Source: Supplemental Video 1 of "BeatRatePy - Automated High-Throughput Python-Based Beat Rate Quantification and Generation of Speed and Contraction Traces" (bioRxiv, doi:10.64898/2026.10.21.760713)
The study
The authors film heart muscle cells and other cardiac samples without dyes, and develop a Python notebook that measures motion from the recordings. Here the sample is a monolayer of cardiomyocytes derived from human induced pluripotent stem cells (hiPSC-CMs) in a 96-well plate, kept at 37°C and 5% CO2. Wells were filmed once the cells were beating spontaneously; no drug treatment is mentioned.

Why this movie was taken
It shows the full field of view of a recording alongside the computed motion signal. Left: transmitted-light brightfield (5× objective), background-subtracted to remove vignetting. Centre: pixel variance, calculated over a short rolling window of frames; brighter means a larger local intensity change. It is not a fluorescent marker. Right: merge, variance in magenta over the grey image. The variance stack is padded with black frames, so the centre panel is blank at the start. 612 frames, about 31 per second, played in real time; clock 0.00 to 19.70 s. Scale bar 500 µm.

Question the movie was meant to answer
Where and when across the monolayer is motion detected, and how does it vary over the recording?

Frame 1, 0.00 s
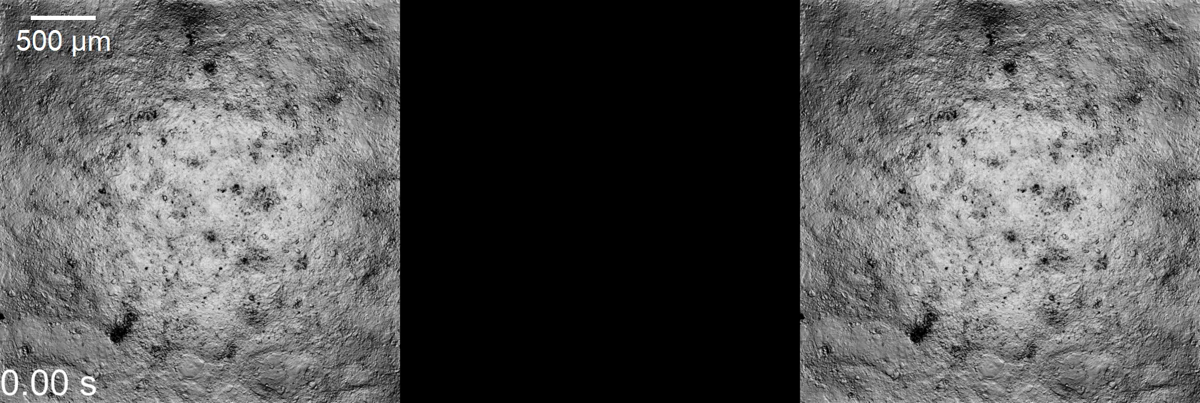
The cardiomyocytes form a confluent, electrically coupled sheet that covers the whole field, several millimetres of textured tissue with no obvious cell-free gap. The dense dark clumps, the largest near the lower-left edge, are probably piled-up cells or dead cells and debris resting on the sheet; brightfield cannot tell these apart.

In hiPSC-cardiomyocytes generally, immature cells depolarise spontaneously, through pacemaker currents and calcium release from the sarcoplasmic reticulum. Gap junctions pass each action potential to neighbouring cells, calcium enters through L-type channels and triggers further release, and calcium binding to troponin lets myosin pull on actin. Calcium reuptake and extrusion then let the sarcomeres relax. Because the cells adhere to each other and to the well, a contraction in one region also tugs on its neighbours, so motion need not mean that the moving cells are themselves shortening.

The recording tests where and when this undrugged sheet moves. Variance should rise during both shortening and relengthening, and more strongly where textured or dark structures shift, so it reports movement rather than force or voltage.

The well was already beating when filmed, but a single still cannot show whether the cells are now contracted or at rest. The empty variance panel is padding, not evidence of quiescence.

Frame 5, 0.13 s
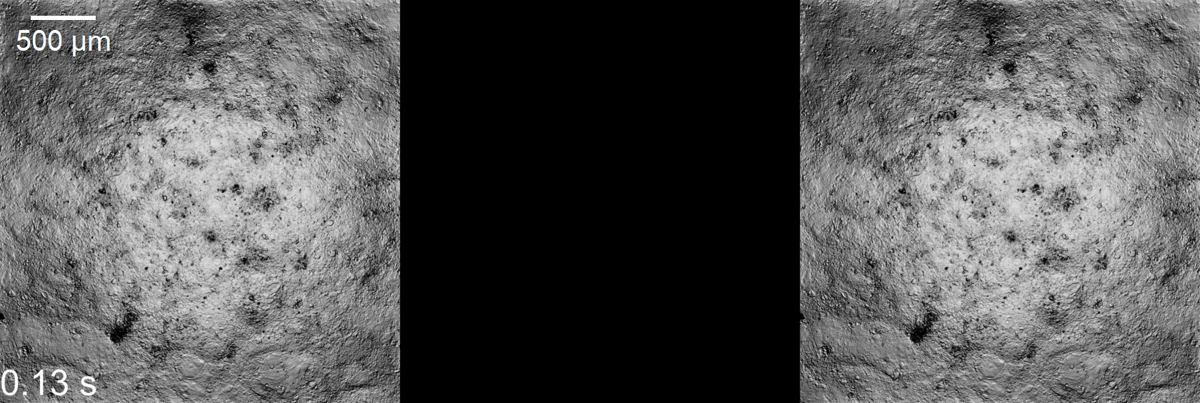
The cardiomyocyte sheet makes no clear movement over these 0.13 s: the dark clumps and the fine surface texture keep their positions relative to one another, with no coordinated shift that stands out from frame-to-frame flicker. The likeliest reading is that the cells are between beats, with cytosolic calcium low and few myosin heads bound to actin, while pacemaker currents and calcium cycling carry the membrane toward its next action potential. That is a guess, because a sheet briefly held at peak shortening would also look still, and electrical or calcium activity can precede visible motion. In hiPSC-cardiomyocytes generally, a beat lasts from a few tenths of a second to about a second and pauses can last a second or more, so so short a stillness says nothing about rate or rhythm. The variance panel is still padding and cannot yet support quiescence.

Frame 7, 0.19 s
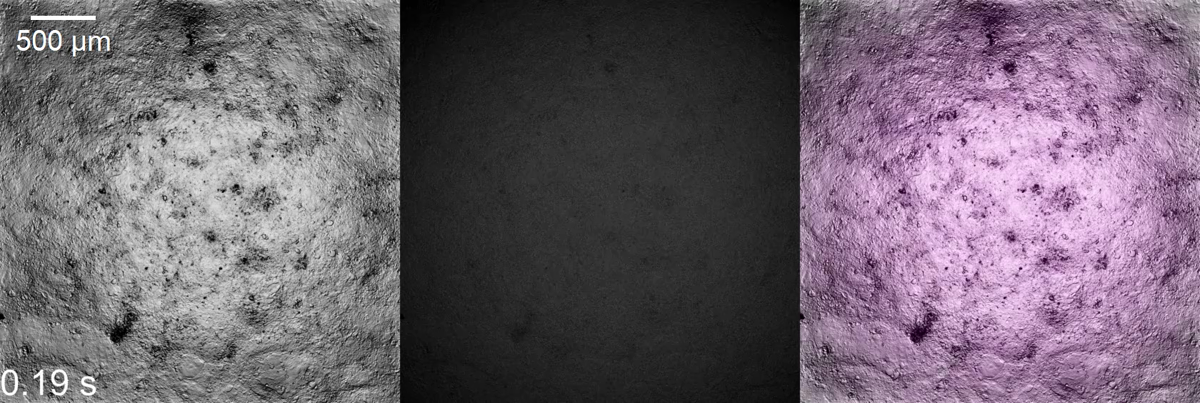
The cardiomyocyte sheet is still mechanically quiet: clumps, rounded cells and fine texture keep their positions through 0.19 s. The variance measurement is now live and supports this for the short window of frames it covers. It is low and nearly featureless across the monolayer, with no patch or travelling front of motion. The dark clumps give less variance than their surroundings, whereas a moving clump should light up at its edges. This faint, brightness-following signal is therefore probably lamp flicker or camera noise, and the tint over the merged image should not be read as a sheet-wide contraction.

The cells are most likely in diastole, with calcium largely back in the sarcoplasmic reticulum or pumped out of the cell, and few cross-bridges cycling. A held contraction is less likely as the stillness lengthens, since shortening usually passes quickly into relengthening, but it is not excluded. Pacemaker depolarisation could be under way unseen.

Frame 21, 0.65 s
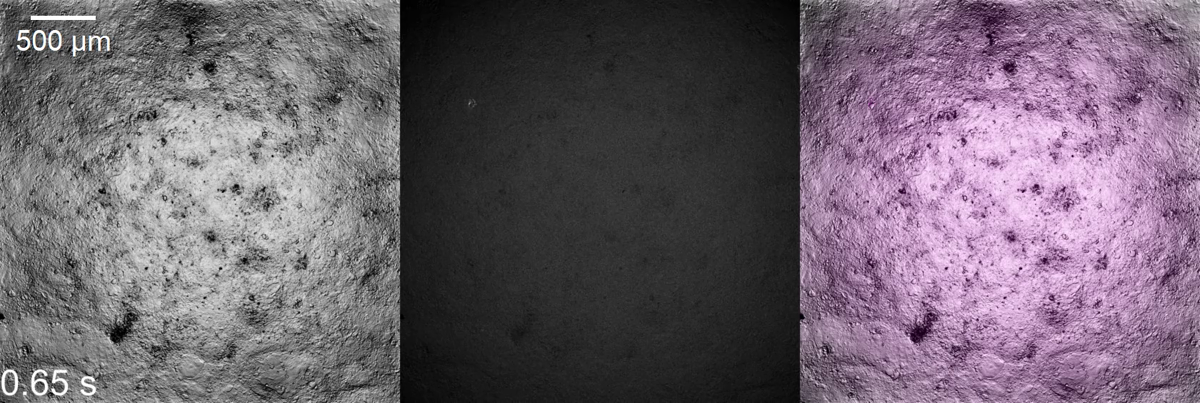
The cardiomyocyte sheet stays mechanically quiet through 0.65 s, with clumps and surface texture holding position and variance low almost everywhere. A stillness of over half a second makes a held contraction less likely still and favours diastole, with calcium kept low by SERCA and the sodium-calcium exchanger. Slow depolarisation toward threshold is probably under way, but neither panel can show it.

Two tiny sites are exceptions. A short streak near the lower edge, left of centre, moves briefly around 0.5 s. A ring-like spot about 70 µm across, in the upper-left part of the sheet, is faint at 0.58 s and strong by 0.65 s. The tissue around them does not respond. The ring outlines a small raised feature that stays in place in brightfield, so it is not something drifting past. It may be a cell or small cluster twitching out of step with the sheet, or a loosely tethered rounded cell rocking in the medium. A first sign of a beat also remains possible; only spread into neighbouring cells would support that.

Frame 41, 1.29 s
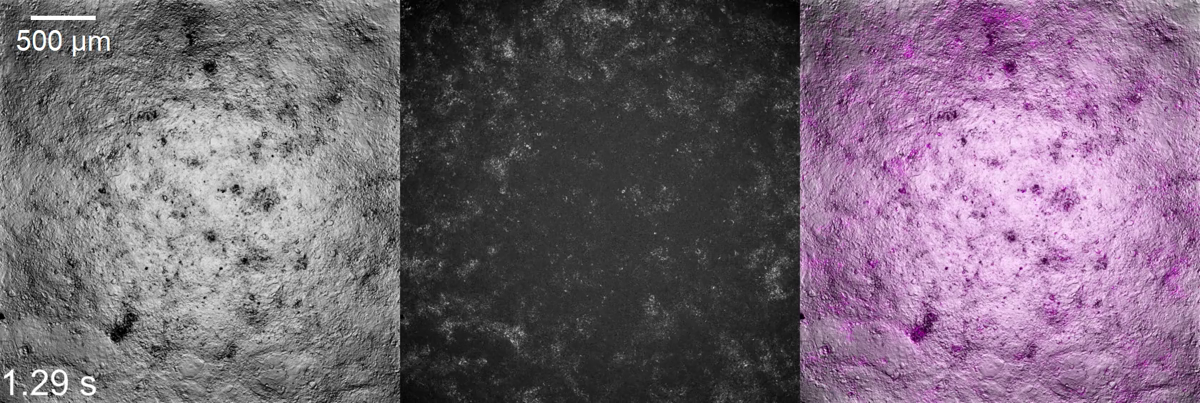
The sheet has fired its first recorded beat, ending a quiet period that now reads convincingly as diastole. Variance is still near baseline at 1.03 s, apart from faint patches near the upper edge, but by 1.10 s motion is scattered across the whole monolayer and by 1.16 s it is at its strongest. Gap-junction coupling probably explains this: hiPSC-cardiomyocyte sheets elsewhere conduct at about 9-23 cm/s (PMC7844414, PMC7511828), crossing this roughly 3 mm field in about one frame. The upper patches may mark slightly earlier shortening, but do not locate a pacemaker.

Calcium release and cross-bridge cycling probably drove this abrupt onset. By 1.29 s the variance is weaker but persists in much the same places, and brightfield features are still moving away from their resting positions. The sheet is therefore still shortening, now more slowly. Variance is patchy and stronger toward the periphery, perhaps from uneven tension or simply richer fine texture there.

The earlier ring-like spot gave a strong pulse and then a weaker one at about 0.84 s, fading by about 1 s without spreading. Two pulses suit an out-and-back twitch of a small cell group, but the lack of spread and the gap of about 0.4 s argue against it being this beat's origin.

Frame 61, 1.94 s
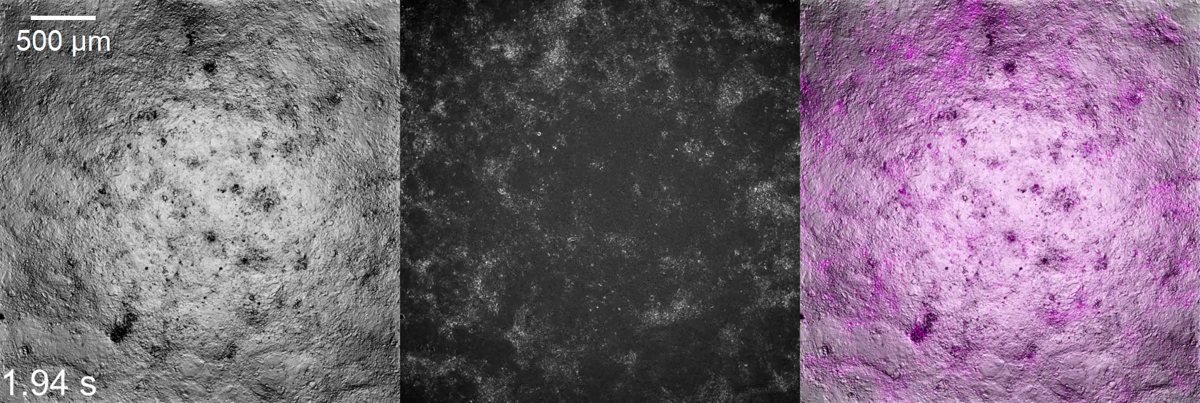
The cardiomyocyte sheet holds its first contraction and then starts to relengthen, upper region first. Motion persists at 1.42 s, survives by 1.55 s mainly as faint patches, clearest toward the lower corners, and is near baseline by 1.68 s. The tissue is not back at rest in this stillness: brightfield features remain about 1-2 µm from their resting positions. Cross-bridges are probably still holding it shortened.

Motion returns by 1.81 s, mostly in the upper part and left flank, and by 1.94 s it spans the monolayer. The displaced features are by then moving back toward rest, about halfway in all. This second bout is therefore relengthening of the same beat, not a second contraction, and it fits cross-bridge detachment as SERCA and the sodium-calcium exchanger clear calcium.

The lower third begins this return about 0.07 s after the upper third, whereas the first bout began across the field within about one frame. Conduction at the speeds reported for such sheets cannot alone account for that lag. Upper cells may have shorter action potentials or clear calcium sooner, or the tissue there may recoil more readily.

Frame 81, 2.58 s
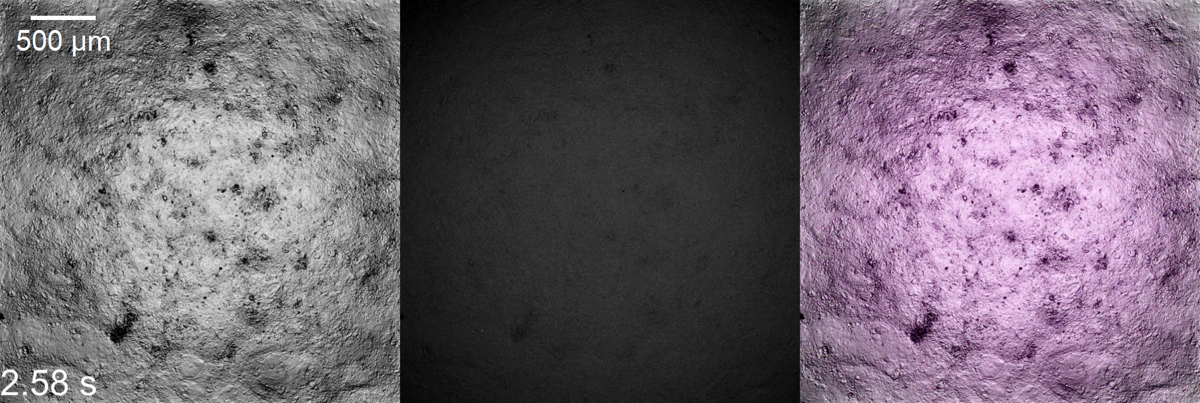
The cardiomyocyte sheet finishes relengthening and becomes still, upper region first. Motion is still widespread at 2.07 s. By 2.20 s the remaining patches lie mainly in the lower half and right flank, by 2.26 s only traces persist there, and from 2.33 to 2.58 s variance stays at baseline.

Brightfield features return nearly to their pre-beat positions over this interval, which completes one slow beat: fast shortening, a hold, then relengthening as calcium is cleared and cross-bridges detach. The last tenth or so of the displacement is still being lost when variance has already gone flat, so relaxation has a slow tail that variance misses. In another study of hiPSC-cardiomyocyte sheets, relaxation also had fast and slow phases, and the slow one was tentatively linked to calcium extrusion by the sodium-calcium exchanger (PMC7511828); viscoelastic recoil could look alike.

The upper region both began this relengthening first and ended it first, by roughly 0.06 s. The sheet is now most likely in diastole.

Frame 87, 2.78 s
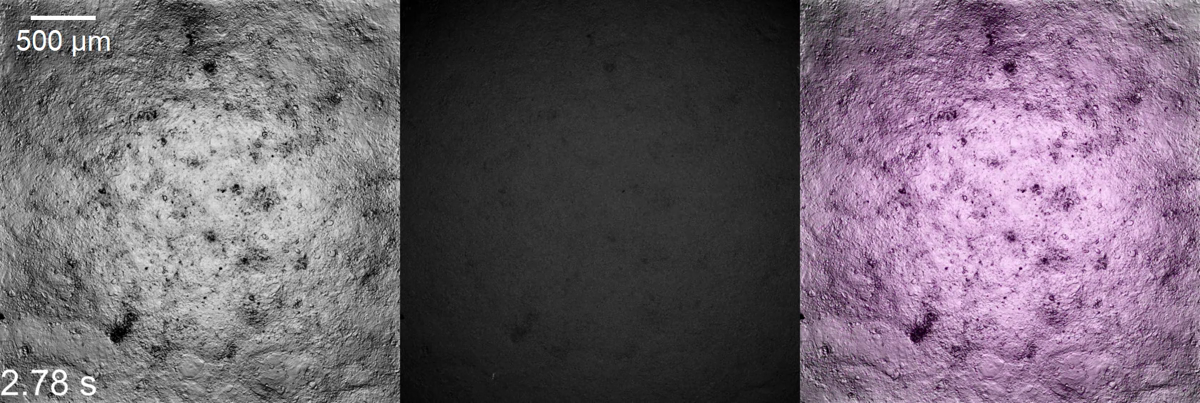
The cardiomyocyte sheet stays almost at rest through 2.78 s, with variance at baseline across the monolayer and clumps and surface texture close to their pre-beat positions. Only the slow tail of relengthening remains, a few per cent of the beat's displacement. The whole beat, from onset to the end of detectable variance, took a little over 1.2 s.

The cells are probably in early diastole, with calcium falling to its resting level and pacemaker currents slowly depolarising the membrane unseen.

A tiny streak of variance near the lower edge, left of centre, stays isolated, but it lies where a similar streak moved at about 0.5 s. Drifting debris would not be expected to return to one spot, so a fixed structure moves there: probably a small cell group twitching out of step with the sheet, or something tethered to it. Recurrence once per beat would favour a link to the beating.

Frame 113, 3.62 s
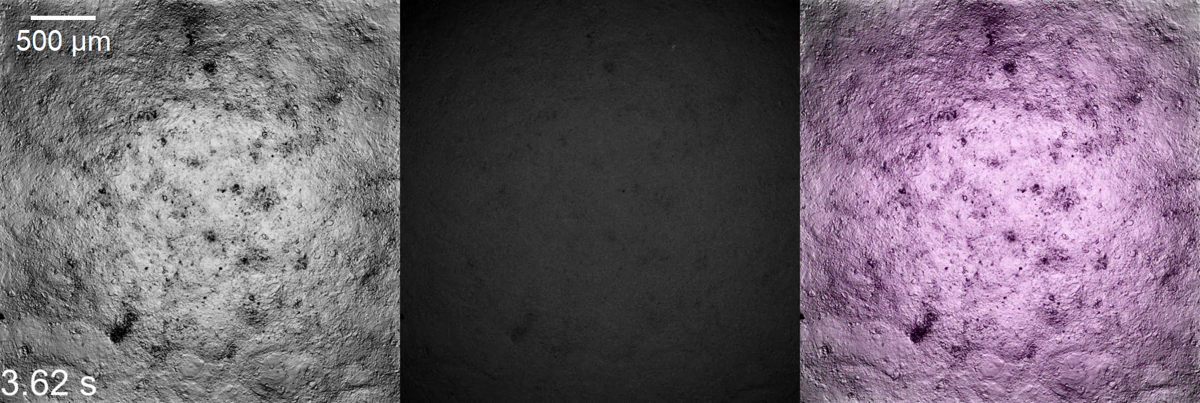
The cardiomyocyte sheet as a whole stays at rest through 3.62 s, with variance at baseline apart from isolated points and clumps and texture holding position. The quiet has now lasted about 1.3 s, and the slow tail of relengthening has faded into it. At least 2.5 s have passed since the beat began, a spontaneous rate below about 24 per minute. The cells are probably in diastole, with calcium low and pacemaker currents and calcium cycling slowly bringing the membrane toward threshold, unseen here.

The ring-like spot in the upper left moves again, with a pulse at about 3.16 s and a weaker one around 3.3-3.4 s, about 2.5 s after its first appearance and in the same place. Its neighbours again stay still. An out-and-back movement repeated at nearly the sheet's own interval does not fit debris; a poorly coupled cell or small cluster twitching late in diastole fits better, perhaps from its own action potential or from spontaneous calcium release. A further speck near the upper edge at 3.4-3.6 s also stays isolated. The lower streak is over by 2.91 s.

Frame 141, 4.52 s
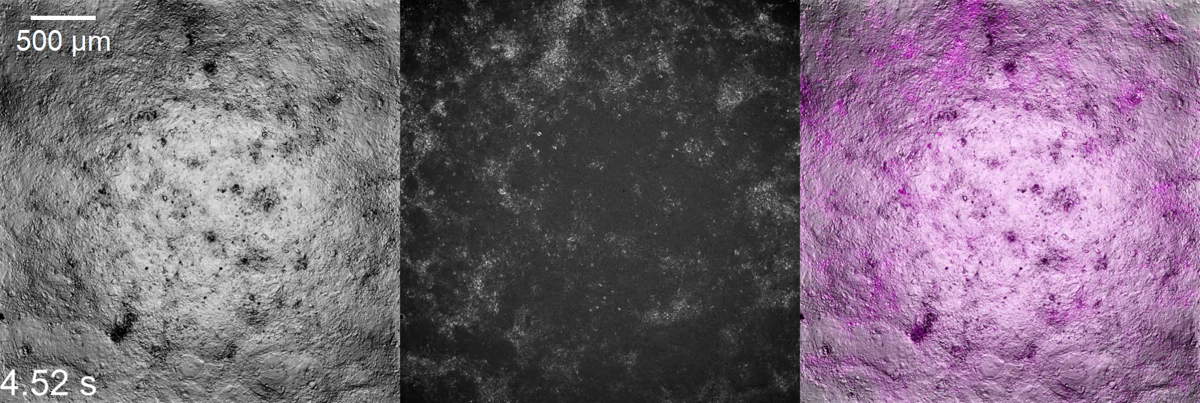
The cardiomyocyte sheet repeats the whole sequence: shortening, a brief hold near peak contraction, then relengthening. After about 1.3 s of rest, motion spans the monolayer by 3.75 s, weakens by 3.88 s, survives at 4.07 s mainly along the flanks and upper edge, and is near baseline by 4.26 s. Brightfield features are then held away from their resting positions. Motion returns faintly in the upper region at 4.39 s and spreads widely by 4.52 s as the features start back toward rest.

Calcium release probably drives the first bout, and calcium removal with cross-bridge detachment the second. Shortening again begins almost everywhere within a frame, while relengthening starts in the lower third about 0.07 s after the upper third. The repeat makes the difference more likely to lie in how long cells stay contracted, through action-potential duration or calcium clearance, than in when they are activated; uneven passive recoil could add to it.

Onset to onset, the first interval is about 2.6 s, or 23 beats per minute.

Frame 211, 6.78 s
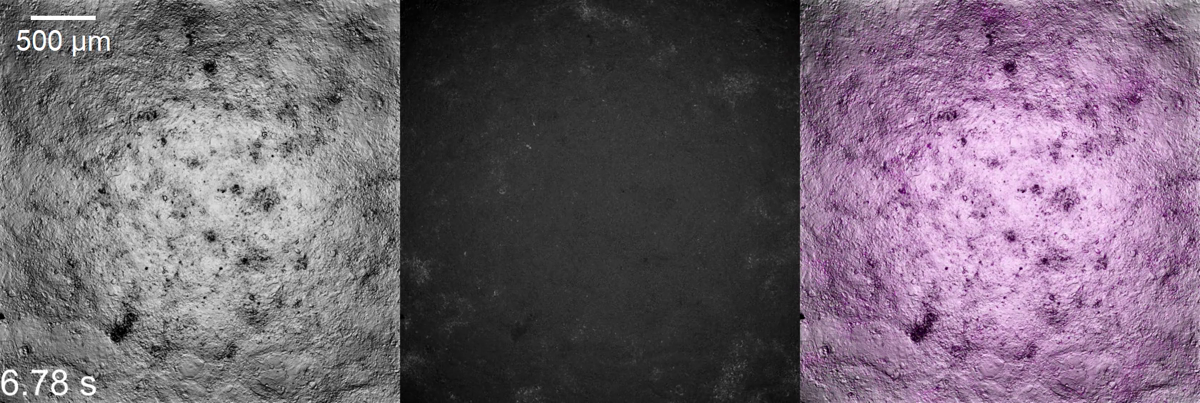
The cardiomyocyte sheet finishes relaxing, rests, and starts a third beat close to when a steady rhythm of about 2.6 s predicts. The relengthening seen at 4.52 s is over by 4.91 s apart from its slow tail, and the sheet then stays at baseline until about 6.27 s. Motion begins at about 6.3 s and spans the monolayer by 6.40 s. This interval is about 2.6 s, or 23 beats per minute, which suggests that the coupled pacemaking cells reach threshold regularly.

Within this rest the lower streak moves at about 5.6 s and the upper-left ring at about 5.8 s, each in its usual place and without spreading. The ring now has moved once in every cycle, about 2.1-2.2 s after a beat begins and 0.4-0.5 s before the next. It is probably a small, poorly coupled cell group whose late-diastolic twitch is set by the sheet's rhythm; the long lead without spread makes it a poor candidate for the pacemaker.

By 6.78 s only faint patches remain along the flanks and the upper and lower edges. Brightfield features are fully displaced, so the cells are near peak shortening, probably with cross-bridges still attached and calcium not yet cleared. Motion now lingers at both upper and lower edges, so the end of shortening shows no clear upper-to-lower order.

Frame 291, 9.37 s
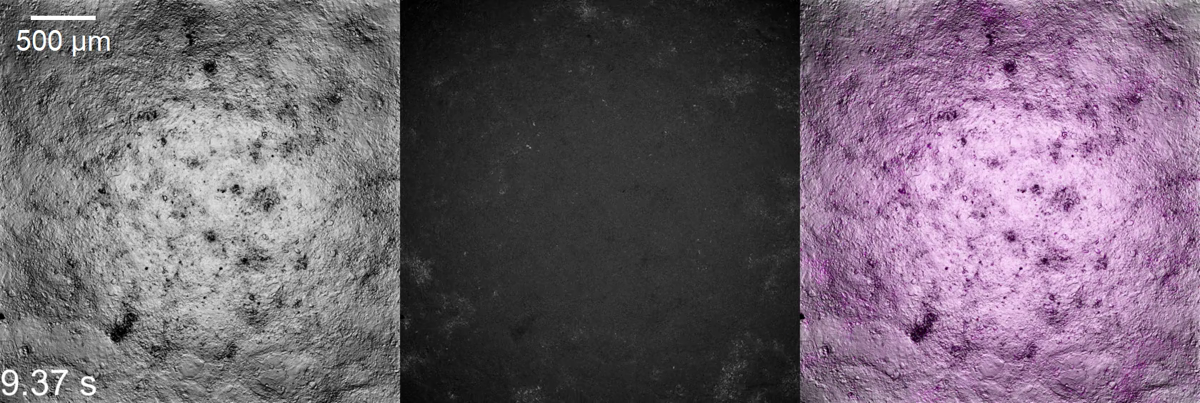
The cardiomyocyte sheet completes its third beat, rests, and is partway through a fourth, so the slow rhythm is holding. The return of motion is widespread at 7.24 s as the displaced tissue moves back toward rest, fitting calcium clearance. The sheet is quiet at 7.62, 8.08 and 8.53 s, which fits diastole with unseen depolarisation toward threshold, while the lower streak and then the upper-left ring make their isolated movements at about 8.3 and 8.5 s. Motion again spans the monolayer at 8.91 s. By 9.37 s the same faint peripheral patches remain as at 6.78 s, about 2.6 s earlier, so the cells are again near peak shortening.

Three cycles from the first onset average 2.6 s, about 23 beats per minute. Such regularity suggests stable pacemaking in well-coupled cells.

Relengthening starts about 0.07 s later in the lower third than the upper, as before, whereas shortening at 8.91 s is merely stronger in the upper and left regions. The centre gives the weakest variance, but at the hold its larger features shift about 2 µm, at least as far as those nearer the periphery. It is therefore not still: its fine texture is probably smoother, or less of its motion occurs at the scale of single cells.

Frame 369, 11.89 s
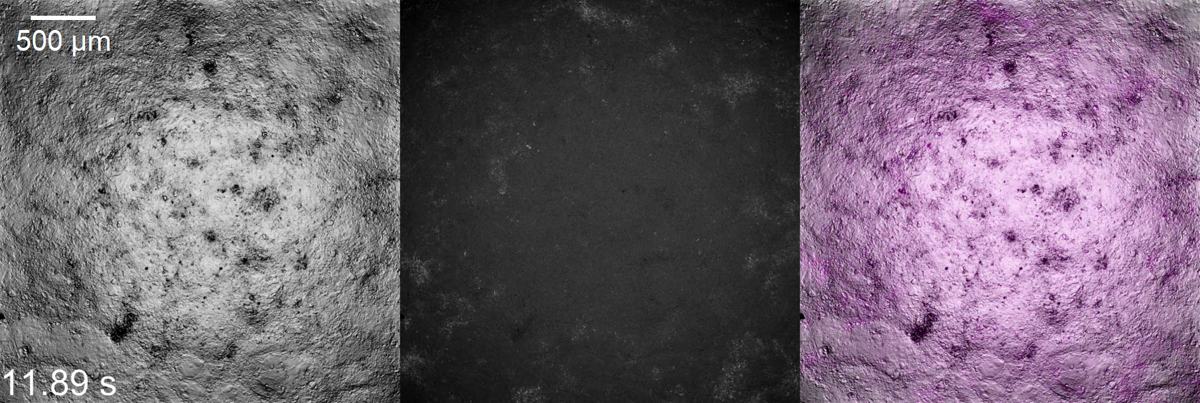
The cardiomyocyte sheet completes its fourth beat and shortens into a fifth with no visible change in rhythm or tissue structure. Motion is widespread at 9.82 s as the displaced tissue returns toward rest, probably as calcium is cleared. The sheet as a whole is then quiet at 10.21, 10.59 and 11.05 s, fitting diastole, and moves again across the monolayer by 11.50 s. Two small sites again move alone during this rest: the lower streak at about 10.7 s and the upper-left ring at about 11.1 s, about 0.3 s before the next beat. Four cycles average 2.6 s, about 23 beats per minute, so pacemaking is probably stable.

At 11.89 s motion lingers in much the same peripheral patches as at 9.37 s, suggesting nearly the same stage just before peak shortening. It is slightly stronger in the upper right and mid-left, as expected if this view falls a little earlier in the beat, though a small beat-to-beat difference is possible.

The shortening at 11.50 s again favours the upper and left regions, as at 8.91 s, whereas relengthening at 9.82 s is also strong in the lower half. This fits repeatable regional mechanics, but snapshots still cannot locate a pacemaker.

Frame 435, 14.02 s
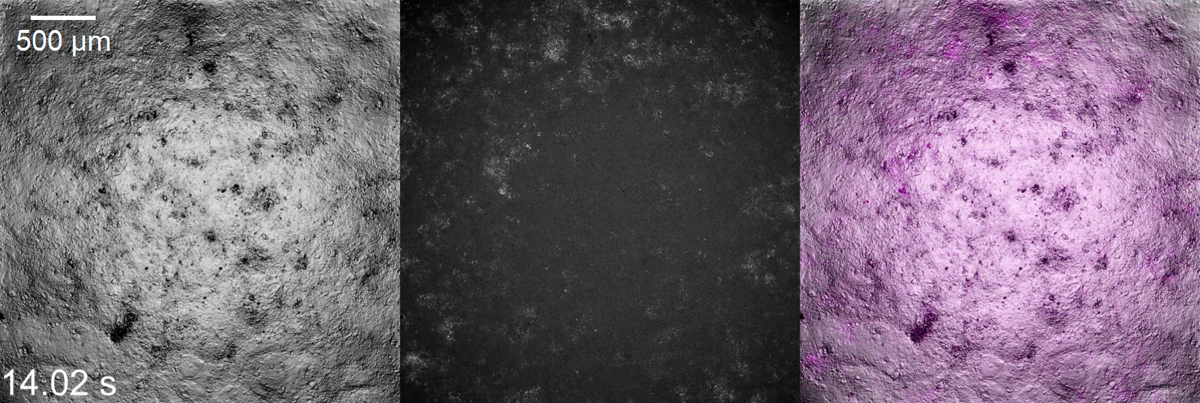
The cardiomyocyte sheet completes its fifth beat, rests and begins a sixth on schedule. Motion at 12.27 s is strong across most of the monolayer, fitting relengthening as calcium is cleared and cross-bridges detach. By 12.60 s only faint motion remains, mainly in the lower half and toward the lower right, much as when the first beat ended. The sheet is quiet at 12.92, 13.31 and 13.70 s, probably in diastole, then moves again by 14.02 s. Five cycles still average 2.5-2.6 s, about 23-24 beats per minute, so pacemaking remains steady.

The new bout, presumably shortening, is strongest in the upper and left regions, as at 8.91 and 11.50 s. Together with the late lower motion at 12.60 s, this strengthens the upper-to-lower order, though regional differences in activation, action-potential duration or stiffness could all produce it. A small dark clump left of centre gives variance in both bouts, suggesting it is attached and carried by the beating tissue.

